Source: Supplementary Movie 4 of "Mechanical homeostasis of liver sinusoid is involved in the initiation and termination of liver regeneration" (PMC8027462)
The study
The authors remove two-thirds of the liver (partial hepatectomy, PH) in rodents, analyse the sinusoids (the capillaries carrying blood from portal vein to central vein) and blood flow, and test whether mechanical forces from flow take part in regeneration.

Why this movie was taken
It is the normal-liver member of a set of three; the other two show liver 1 day and 3 days after PH. The abdomen of an animal under isoflurane is opened, the liver surface is placed on thin glass and imaged at 488 nm with a high-speed EM-CCD camera to follow erythrocytes in sinusoids. No added dye is named. The species for this movie is not stated (the paper uses rats and mice). Single greyscale panel; Imaris was used to track erythrocytes over ten frames. The figure legend gives 0.04 s between images; no clock is printed. There is a scale bar at lower left, its value hard to read, and a colour bar labelled Time at lower right.

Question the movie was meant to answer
How do erythrocytes move through the sinusoids of a normal liver, and at what speed?

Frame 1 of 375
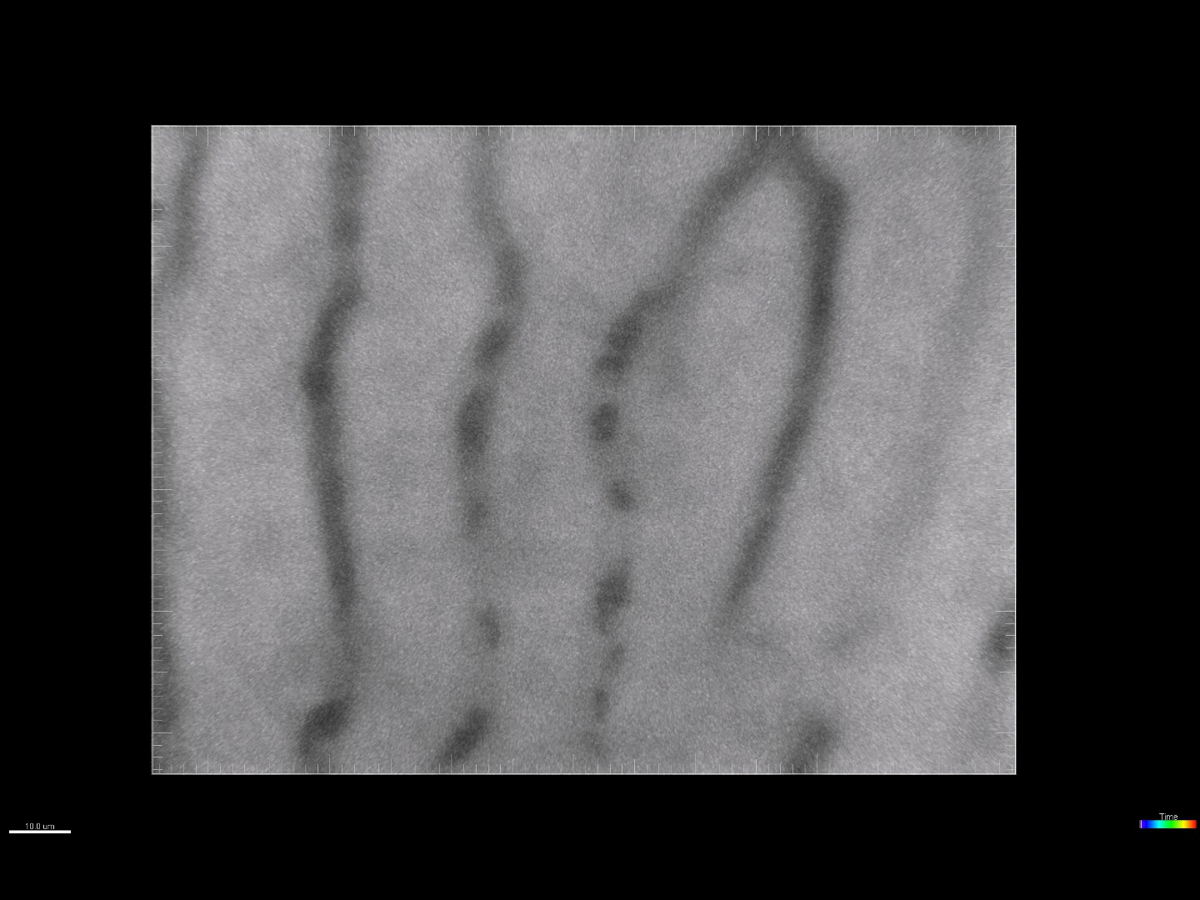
Sinusoids run between the hepatocyte plates of a normal liver lobule, carrying blood from the portal side to the central vein. Their walls are known to be thin, fenestrated endothelium without a continuous basement membrane, so plasma exchanges readily with hepatocytes while erythrocytes stay in the lumen. No dye is named; the erythrocytes probably appear dark because haemoglobin absorbs 488 nm light, against hepatocyte autofluorescence.

Here several roughly parallel sinusoids separate broad bands of parenchyma, and two of them join at a fork. The lumens are barely wider than one erythrocyte, so the cells are lined up nearly in single file, and probably deform to pass. Filling is uneven: in the two middle sinusoids separate erythrocytes alternate with paler gaps, presumably plasma, whereas the other limb of the fork and a neighbouring vessel hold continuous dark columns. Those columns could be tightly packed cells or cells moving fast enough to blur within one exposure. Fainter vessels probably lie out of focus.

The liver is uncut, so this is the baseline for flow, and for the forces it puts on the endothelium, before hepatectomy sends portal blood through less tissue. One frame gives neither direction nor speed; following individual cells every 0.04 s should.

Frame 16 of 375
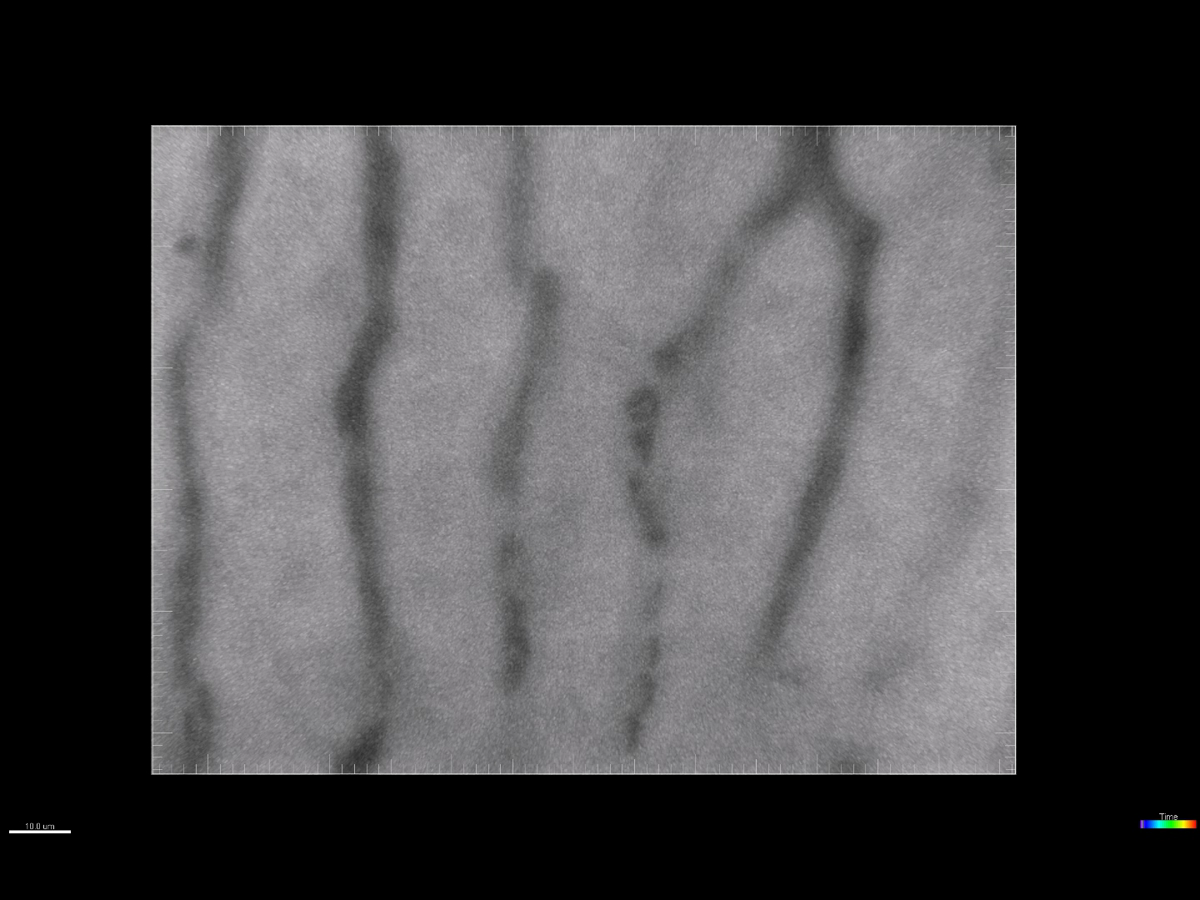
Erythrocytes are advancing toward the fork, and at unequal rates in adjacent sinusoids. Breathing or heartbeat probably moves the whole lobule, since all vessels shift together, so motion has to be judged against the vessel walls. Each image is held for three file frames, so I take 0.04 s per distinct image, with the 10 µm scale bar. In the beaded limb, the cells creep upstream of the junction at a fairly steady 40 µm/s. Trailing cells close on those ahead, so the train bunches just before the bend, perhaps because the lumen narrows there or resistance rises at the junction.

In the neighbouring sinusoid, a dark train travels the same way three to five times faster, at about 130 µm/s upstream and over 200 µm/s farther along. There a cell crosses more than its own length per image, so blur can merge separate cells into the smoother column. Local resistance thus probably sets each vessel's speed, even at similar driving pressure. Faint mottling in the other limb's column also seems to shift toward the fork, at roughly 250 µm/s, which suggests a confluence.

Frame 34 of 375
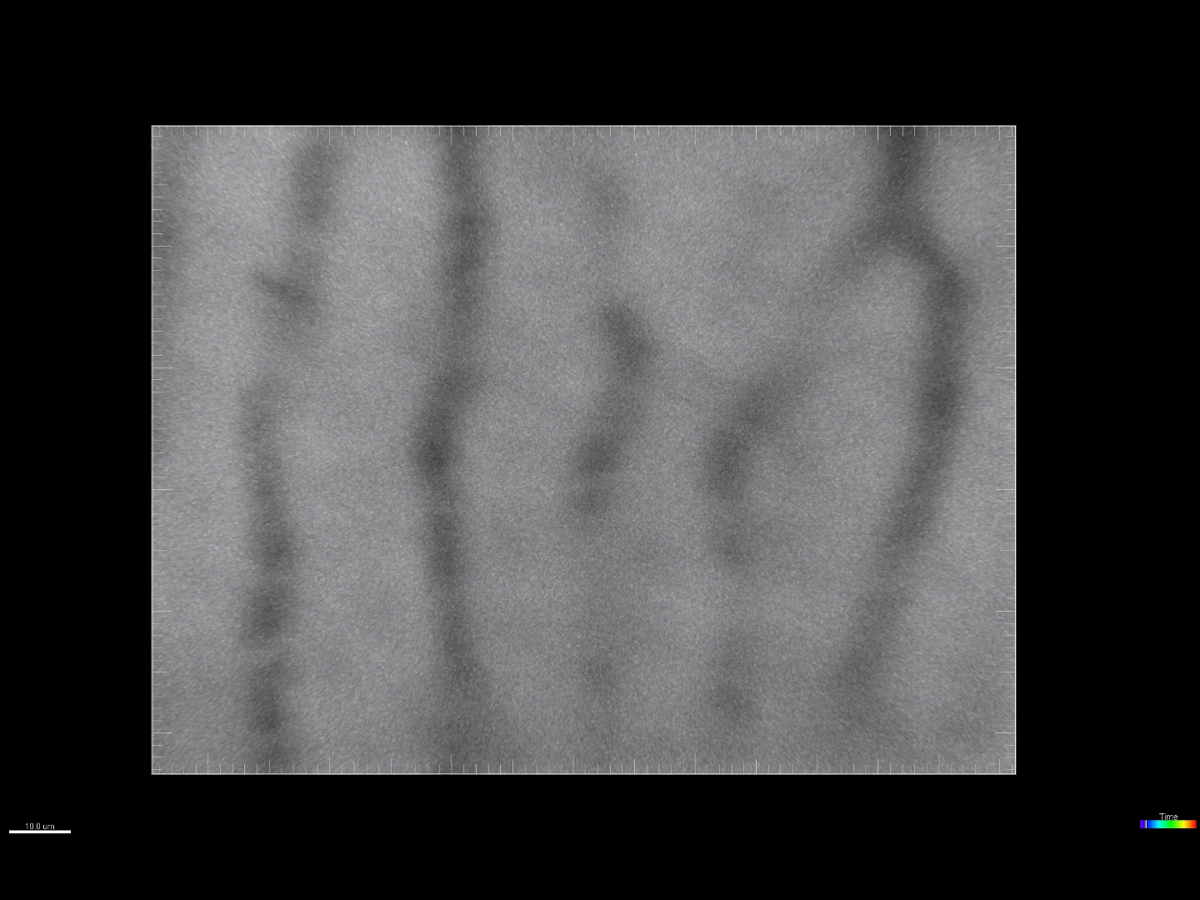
Erythrocytes keep streaming in one direction, but each sinusoid carries its own speed and cell supply. In the vessel beside the beaded limb, the dark train covers about 40 µm in 0.24 s (roughly 170 µm/s, faster farther along), and paler lumen follows it, with a single cell trailing at about 140 µm/s. Plasma thus separates the trains, probably because upstream branch points share out erythrocytes unevenly. In the outermost sinusoid, a pale gap opens in the column and travels the same way at perhaps 200–280 µm/s, so this vessel is also perfused toward the fork end, as expected if these sinusoids share a portal-to-central axis. The beaded limb stays slowest, near 50 µm/s, with cells still crowded at the bend, which supports local resistance setting speed.

The second vessel's column becomes mottled, so it is probably packed with cells; its texture moves at roughly 230 µm/s, fast enough that blur also smooths it. At the end the whole lobule shifts and defocuses, probably with a breath, so that displacement is not blood flow.

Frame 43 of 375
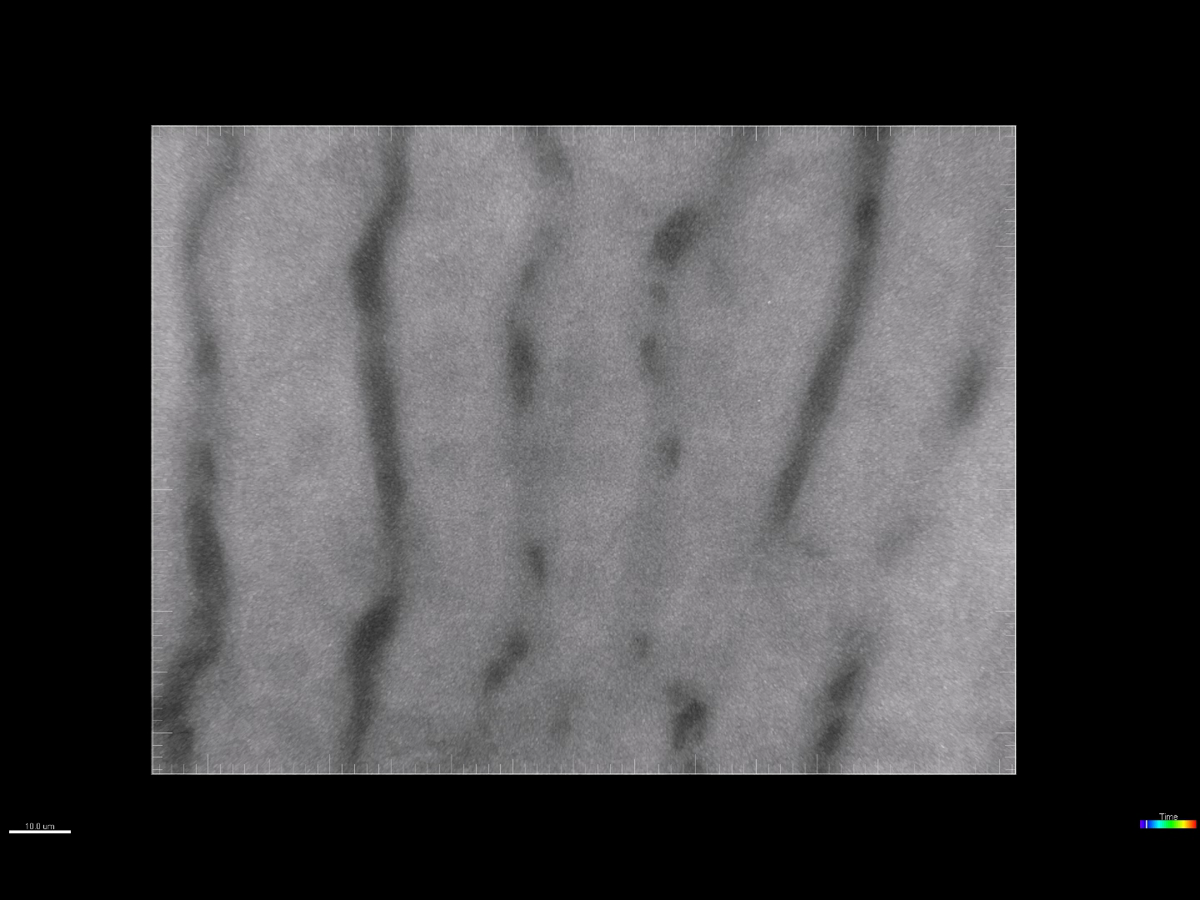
The whole lobule slides about 30 µm in 0.12 s, most of it between two consecutive images and faster than the erythrocytes usually travel. Every sinusoid moves together with the parenchyma, so this is tissue displacement, probably a breath, and not a flow response. Raw positions cannot give blood speed here. Measured against the bend of the beaded limb, cells remain crowded just upstream of the junction, with single erythrocytes strung out behind them, so the slow, sparse supply there probably persists.

The shift carries the fork out of view and exposes sinusoid stretches further upstream. As focus returns, the vessel beside the beaded limb holds short groups of cells separated by plasma, again showing uneven filling. The other limb's dark column ends abruptly near an apparent meeting point with fainter vessels. This may be the tail of a packed train followed by plasma, or the lumen leaving the focal plane. If these vessels do connect, an upstream branch point there could help share out erythrocytes unevenly.

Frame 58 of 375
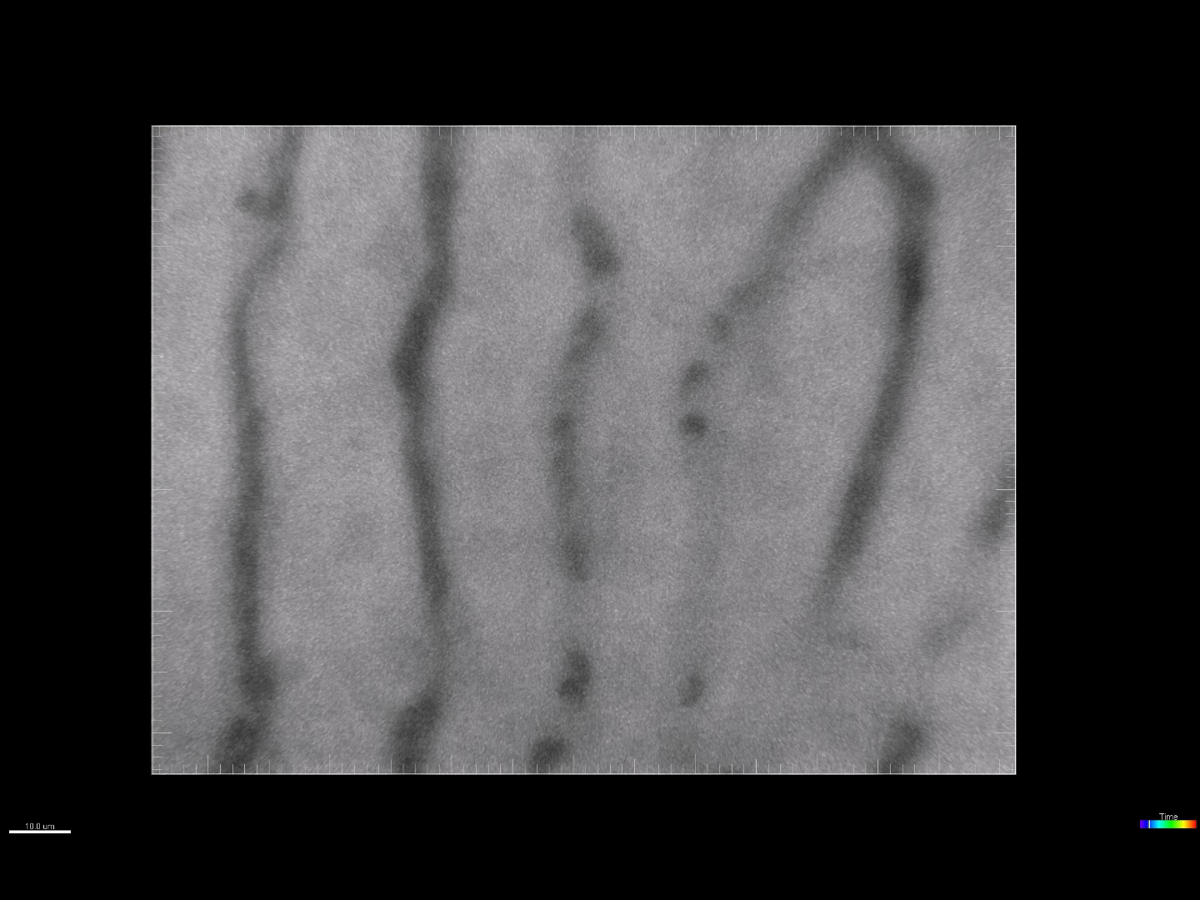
Erythrocytes keep flowing toward the fork while the lobule slides back about 16 µm in 0.2 s, probably as the breath ends. Measured against the walls, cells in the beaded limb still creep at about 40–50 µm/s, although one trailing cell reaches about 90 µm/s and roughly halves the gap ahead of it. The dark group crowded at the bend has moved on toward the fork and a single cell now occupies its place, so the bend slows cells without trapping them.

In the neighbouring sinusoid, cells in the downstream stretch run at about 190 µm/s while those further upstream manage only about 65–70 µm/s. The speed changes over one short stretch of the vessel, and a lumen of constant width cannot triple its speed without extra inflow, so a side branch from out of focus probably joins there; local narrowing is the alternative.

The abrupt end of the other limb's column stays nearly fixed to the tissue, so the lumen leaving focus now seems likelier than the tail of a train. A round dark body beside the outermost sinusoid also stays put, perhaps an erythrocyte stalled in a side branch.

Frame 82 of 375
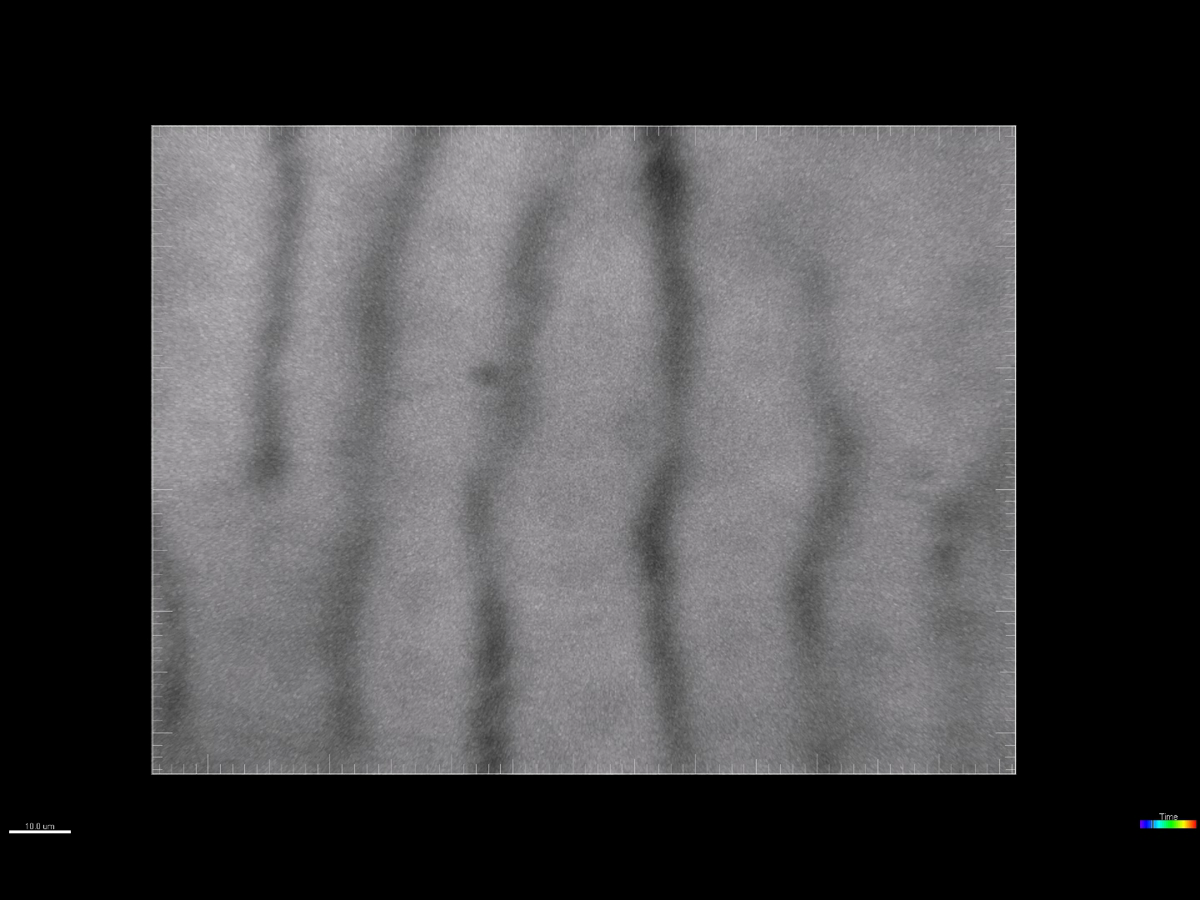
Flow in the beaded limb slackens while nearby sinusoids keep perfusing. Measured against the walls, the two erythrocytes at the bend now advance at about 20–25 µm/s, half their earlier pace, and the cell far behind them slows to about 17 µm/s. Flow has therefore dropped along the whole limb rather than cells simply jamming at the bend. The upstream reach of the neighbouring sinusoid also slows, to about 40 µm/s, but its downstream stretch still runs at roughly 165 µm/s, again suggesting a separate inflow between them. Rising pressure downstream or a weaker supply upstream could slow both slow reaches.

The fork's other limb now breaks into dark groups and paler gaps, which travel toward the fork at about 260 µm/s. Both limbs thus deliver blood into the fork, so it is a confluence, and its fast limb could raise the pressure that the slow one must overcome. The outermost column also shows gaps, so plasma enters these trains too.

The lobule then jumps about 36 µm within 0.08 s, about 0.6 s after the last such shift began, consistent with another breath. The round body keeps its place beside its sinusoid, which fits a lodged cell but equally a fixed structure.

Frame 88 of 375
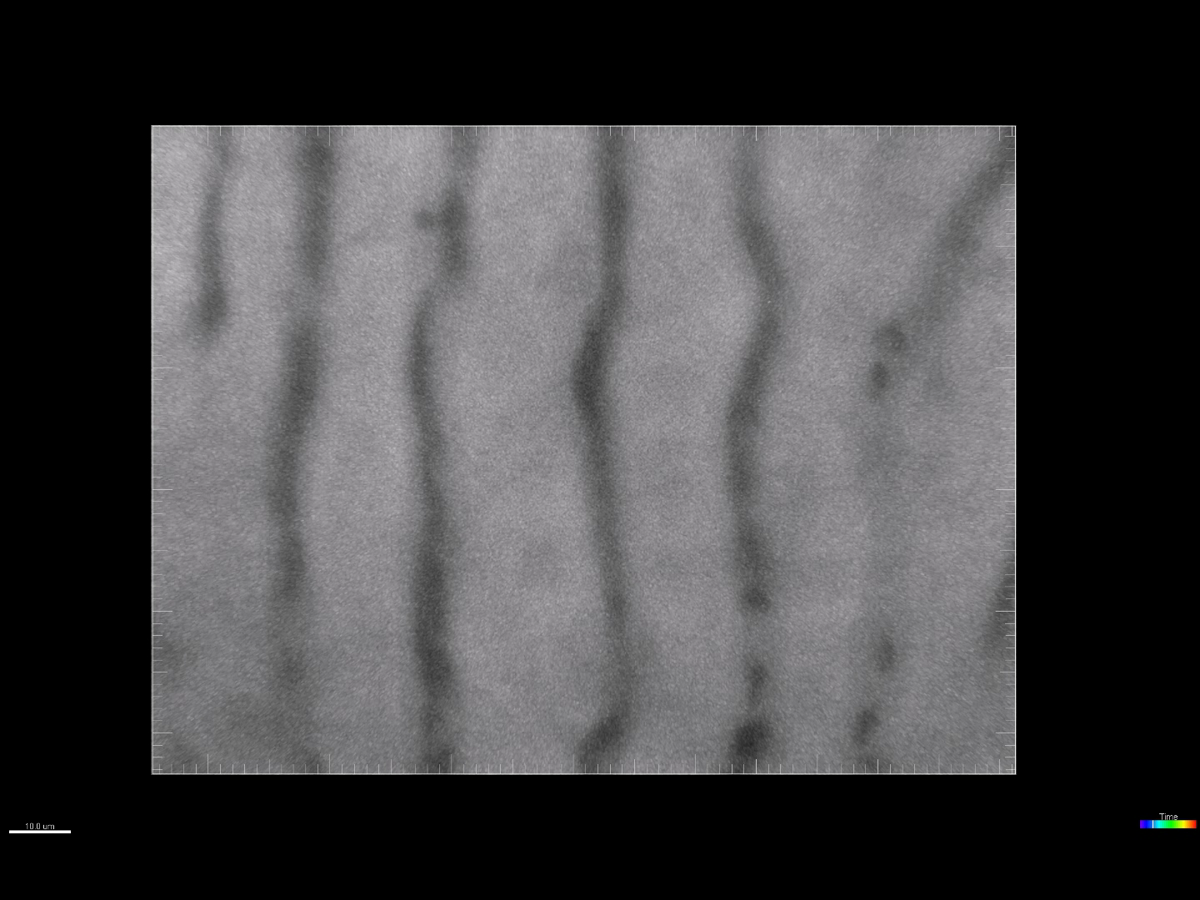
The lobule, rather than the blood, does most of the moving in this interval. Hepatocytes and sinusoids slide together by about 27 µm in 0.08 s, probably the return stroke of the breath that began just before. As the tissue settles back into focus, the sinusoids look narrower and sharper. This is a focus effect and not evidence that their endothelium or stellate cells have constricted the lumen.

With the walls as reference, the paired erythrocytes far back in the beaded limb, beside the oblique vessel, keep roughly their spacing and sit only a few micrometres farther on than before the breath. This fits continued slow creep there, although so short an interval and slight tissue distortion prevent a reliable speed. The stretch of the neighbouring sinusoid that returns to view carries separate cells behind and ahead of pale gaps, so plasma still divides its erythrocyte supply. The round body again keeps its place beside its sinusoid, so it remains either a lodged cell or a fixed structure.

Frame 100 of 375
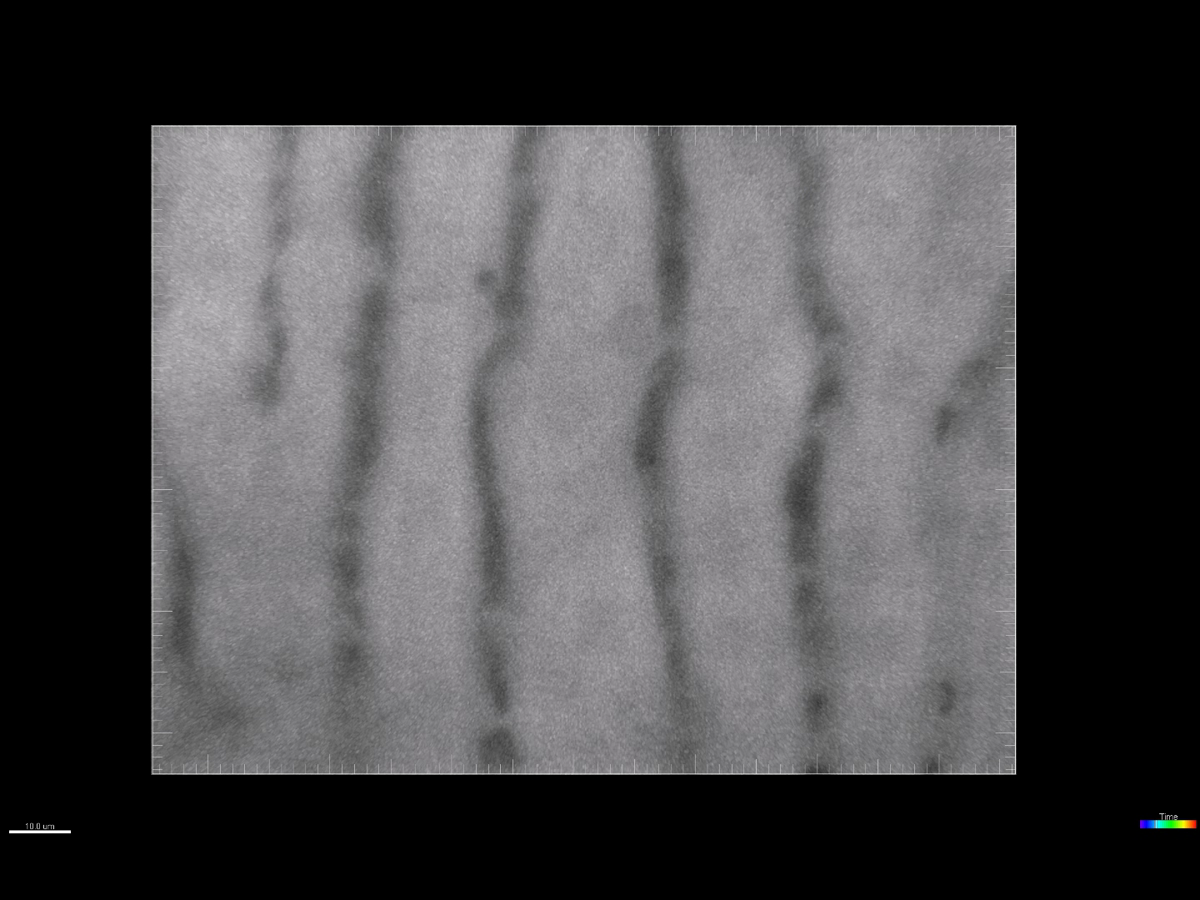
Erythrocytes keep perfusing most sinusoids toward the fork end while the beaded limb creeps. The lobule drifts about 14 µm in 0.16 s, with slight rotation, so I compare cells with nearby walls: both erythrocyte pairs in the beaded limb advance at only about 20 µm/s, extending the local slowdown without stopping.

In its neighbour, the downstream stretch runs at roughly 150 µm/s, yet cells further upstream manage only about 30 µm/s. The contrast persists at the same part of the vessel as one group of cells replaces another, which favours a side branch feeding the faster stretch over a train that is merely stretching.

In the next sinusoid, a gap opens in a previously smooth column and passes the kink at about 250 µm/s. At that speed a cell travels about 10 µm between images, more than its own length, so motion blur probably explains much of the smooth appearance, together with close packing and defocus.

The round body stays beside its sinusoid as cell groups pass, so it is outside the main stream, though still not identifiable as a lodged erythrocyte.

